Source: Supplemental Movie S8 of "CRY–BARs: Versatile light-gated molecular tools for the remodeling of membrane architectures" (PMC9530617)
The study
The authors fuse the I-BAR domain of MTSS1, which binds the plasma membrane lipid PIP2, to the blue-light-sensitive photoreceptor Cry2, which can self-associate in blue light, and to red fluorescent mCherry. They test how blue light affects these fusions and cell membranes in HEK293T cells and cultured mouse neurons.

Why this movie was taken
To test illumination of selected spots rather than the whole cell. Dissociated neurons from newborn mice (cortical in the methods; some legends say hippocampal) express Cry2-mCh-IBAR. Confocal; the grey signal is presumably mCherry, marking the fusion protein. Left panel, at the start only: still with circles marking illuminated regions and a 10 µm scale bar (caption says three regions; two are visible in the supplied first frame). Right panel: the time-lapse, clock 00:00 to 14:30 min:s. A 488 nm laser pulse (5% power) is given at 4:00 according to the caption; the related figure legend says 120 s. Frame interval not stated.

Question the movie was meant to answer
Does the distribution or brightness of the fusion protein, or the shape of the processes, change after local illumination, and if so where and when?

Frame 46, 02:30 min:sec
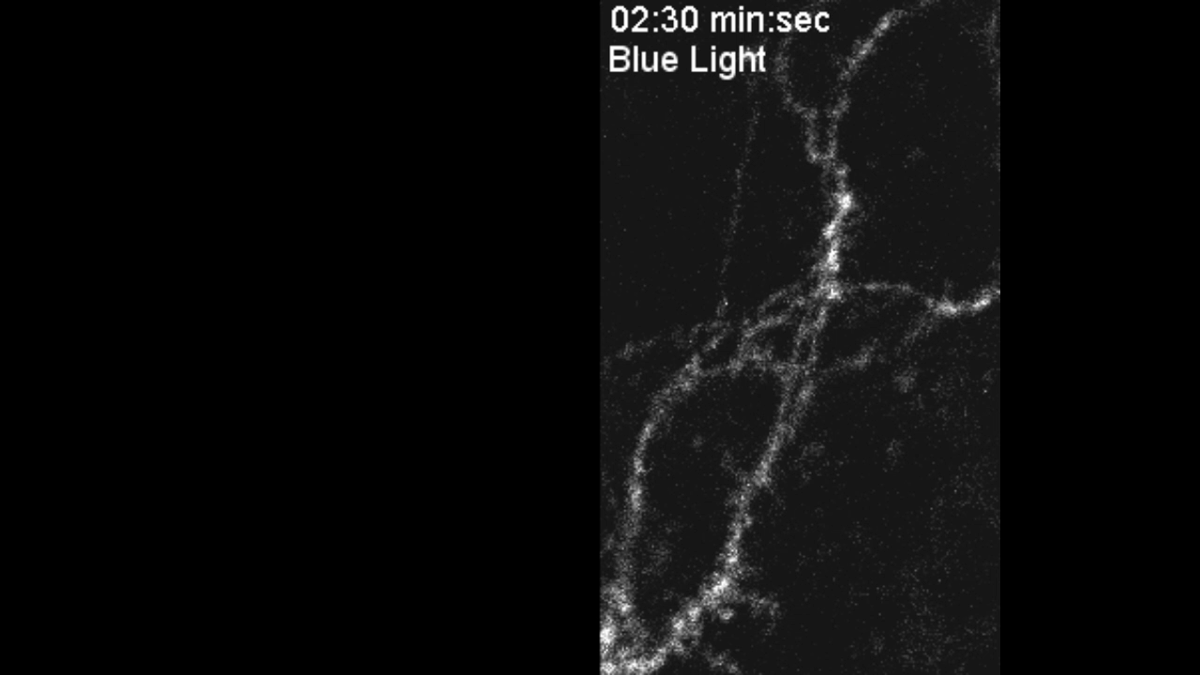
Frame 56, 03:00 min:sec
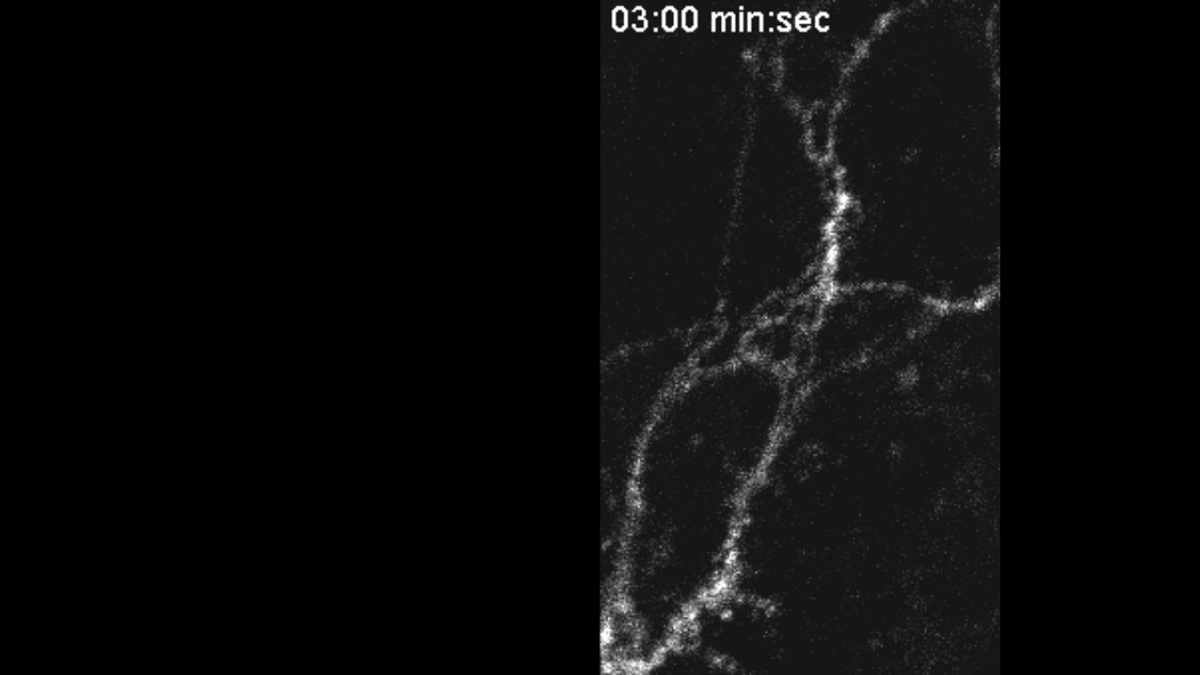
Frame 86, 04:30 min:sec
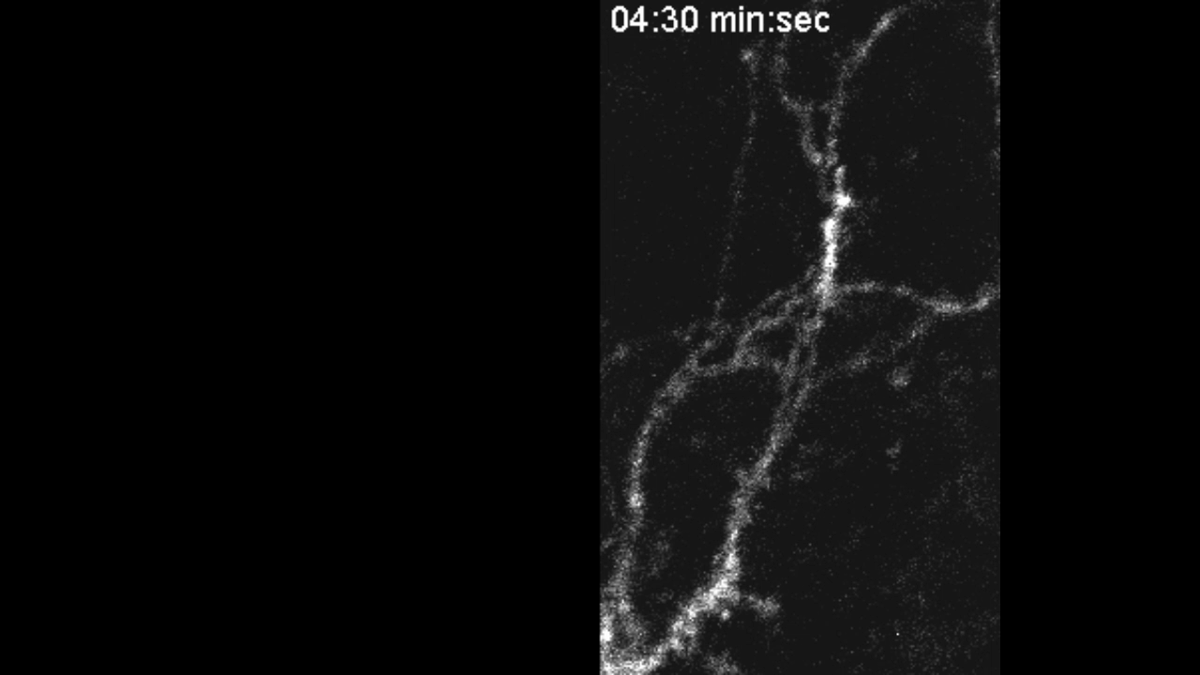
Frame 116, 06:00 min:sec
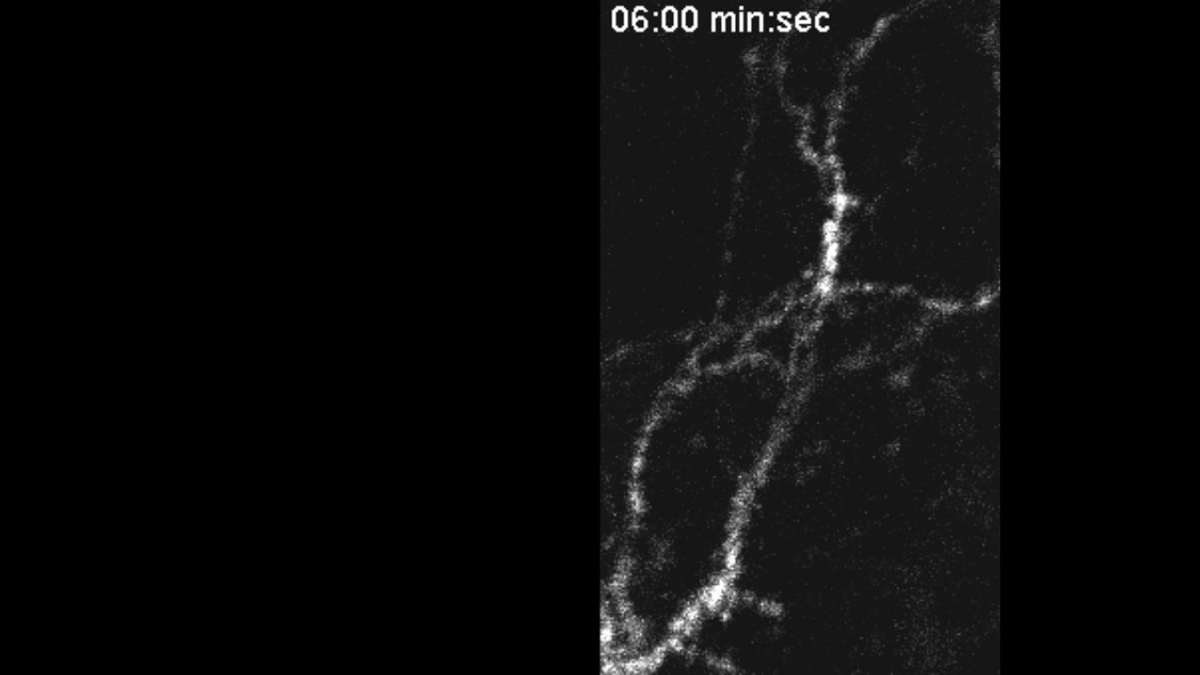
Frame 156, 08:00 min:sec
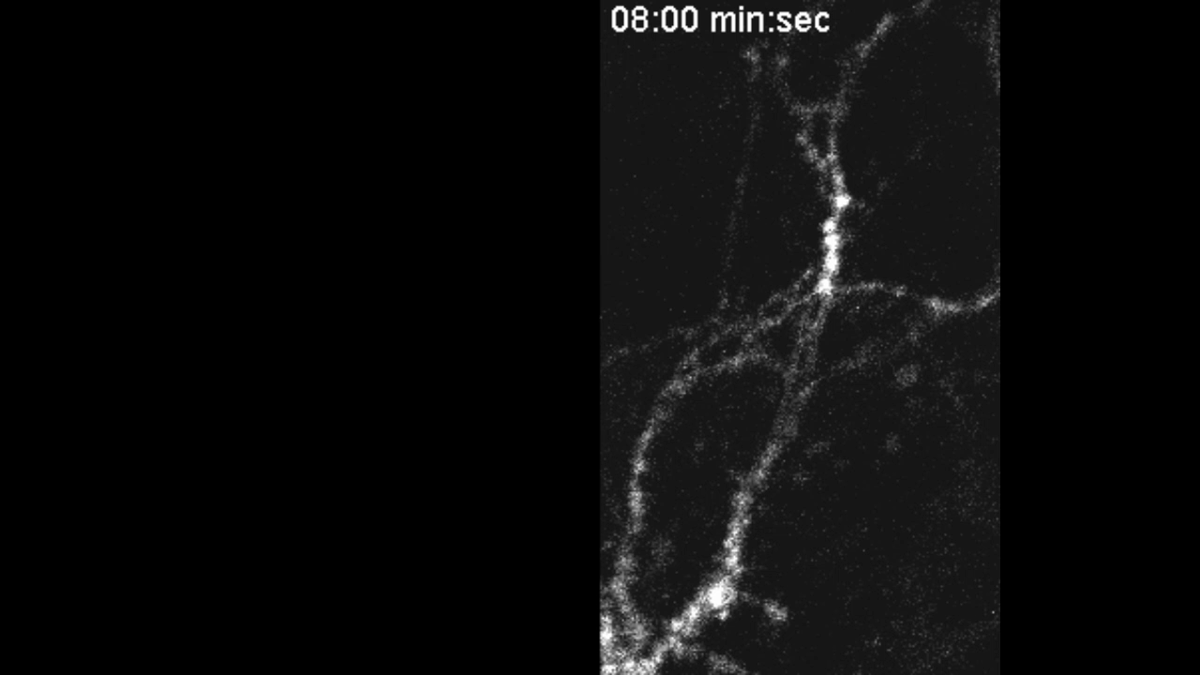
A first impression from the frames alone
Local gain of Cry2-mCh-IBAR lasts about 12 minutes after one labelled pulse, and the lower target keeps rising late. Seen: both targets are brighter by 03:00 and remain so to 14:30. By the earlier note measurements the upper levels off near 30% above baseline, while the lower climbs to about 67% at 13:30 and ends near 61%. Established: Cry2 self-association reverts over minutes in the dark, although large aggregates last longer. Inference: assemblies held together by both Cry2 and PIP2-bound I-BAR domains may outlive the photoreceptor's own lit state and go on capturing protein, giving a local membrane memory of light. A slow supply from distant neurite could also make a late rise without new trapping sites.

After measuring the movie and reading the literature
Lasting local brightening may reflect repeated light pulses
A light-clustered membrane protein builds up at both illuminated spots on one neuron and stays to the end of the movie, but it rises in steps about six images apart, as it does at three spots in a kidney-cell movie, so the spots may have been lit repeatedly and the persistence is not good evidence for a memory of one flash.

Not testable here: the number of light exposures, because there is no acquisition log and no single-pulse, unlit or inert-marker control. That comes first, since the proposed memory depends on it.

What is seen. The first reader saw a PIP2-binding, light-clustered protein gather at two lit stretches of neurite and stay. The pixels agree in 2 of 2 visible targets. The upper rises about 30% and flattens; the lower reaches 1.66 of baseline at clock 13:30 and ends at 1.60. The field is stable, and 0 of 384 random circles on unlit neurite rose. The neurite between the targets loses about 40% while the left branch does not, so simple bleaching is not the explanation. Whole-field signal grows about 12%, so some supply comes from outside the field or focal plane.

The source paper already plots this: Fig 11B shows four lit regions, pooled, climbing and unlit ones declining. Its axis spans 763 s for the same 30 points, so the post-label time is probably about 10.5 min, not 12.

What speaks against one pulse. The rise is a staircase. Both targets step up at acquisitions 6, 12 and 18, and one of two at 24; their detrended traces correlate at 0.80, and later steps concentrate in the circles and the adjoining process. In the HEK movie S3, 3 of 3 lit regions rise into acquisitions 12, 18, 24 and 30, 12 of 12 region-steps (p=0.0003), without a step in distant cell area. Printed Fig 5B shows it by eye. After S3 is spliced, the steps stop and the gain decays over minutes. In S2, clusters disperse with a half-time near 2 min.

What weakens this. S8 labels only one exposure. Its last step is weak. Period-six power also appears outside the targets, with a small field-wide dip before each step, and loss between the targets does not mirror the steps. I noticed the period before testing it. S3 decay rates vary widely and two regions end below baseline, so movement contributes.

Inference: the microscope probably re-lit the regions about every six scans (about 70%). The late rise below then needs no special trap, as that target adjoins a large, bright process; that cause is unproven.

So the observation is real and largely published, and the memory reading is unsupported. The useful remainder is a caution, limited to these two movies and their plots: do not estimate single-pulse persistence from them until the settings are checked. One illumination log, or one verified pulse followed for 30 min, would decide it.

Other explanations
A. One pulse makes a long-lived Cry2 plus I-BAR/PIP2 assembly that keeps capturing protein (first reader). For: single label in S8; gain persists in 2 of 2 targets. Against: synchronous steps in both local-illumination movies, decay in 3 of 3 S3 regions once steps stop, dispersal in S2. Needs a verified single pulse; not available. About 10%.
B. Periodic focus, laser or autofocus rhythm of period six superimposed on a real gain. For: regular timing in both movies; period-6 power and a small common dip also outside targets in S8. Against: later steps are positive in targets and not outside (S8 phase 0: upper 2.78, lower 4.72, outside -0.80 grey levels; S3: 4.3-5.9 in lit regions, far -0.41). About 13% as main cause of the steps.
C. Single pulse plus slow diffusive supply, steps by chance. For: depletion of neighbouring neurite to 0.54-0.6 is real. Against: p=0.0003 in S3 and 0.006-0.019 in S8, with the post hoc caveat. About 7%. Supply from neighbours is compatible with the leading explanation too.
D. Drift, bleaching or display scaling as the cause of the gain. Against: constant background, drift under 1 px, 0 of 384 outside circles rose. Local membrane or volume gain is untested without an inert marker and may contribute.

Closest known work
Nearest: PMC9530617 (opened in passages; source), Fig 11B. Same: same experiment, lasting and growing gain. Left as new: only the per-target split, the staircase and the doubt about a single pulse.
PMC5601944 (opened in passages): a single 1-s pulse clusters cytosolic CRY2 variants, dissociation half-times measured; no local illumination or I-BAR; numerical half-time not seen in the passages.
PMC9418249 (opened in passages): locally lit CRY2olig-mRuby3 clusters within 21 s and slowly diffuses away. Same: local gain. Differs: no membrane-binding domain, no long retention.
PMC5482817 (opened in passages): membrane tethering raises local CRY2 concentration and promotes clustering; CRY2 clusters reversible.
PMC9763335 (opened in passages): CRY2olig vesicle clustering; behaviour recovers with tau 6.35 min in the dark.
PMC9998662 (opened in passages): MTSS1 recruited by iLID; no comparable retention in the passages.

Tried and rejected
Drift, background change and held frames as the cause. Random neurite circles as a null: 0 of 384 rose. Cluster coarsening: coefficient of variation was flat in the upper target (0.82 to 0.75) and rose slightly in the lower (0.66 to 0.75), so not useful. Closed mass balance: gains exceed in-field losses. Stepwise mirror-image depletion between targets: not found, r 0.07-0.08. First S3 pass used circles misplaced by about 10 px after the opening still; repeated with the shift corrected. One S3 script failed for memory.

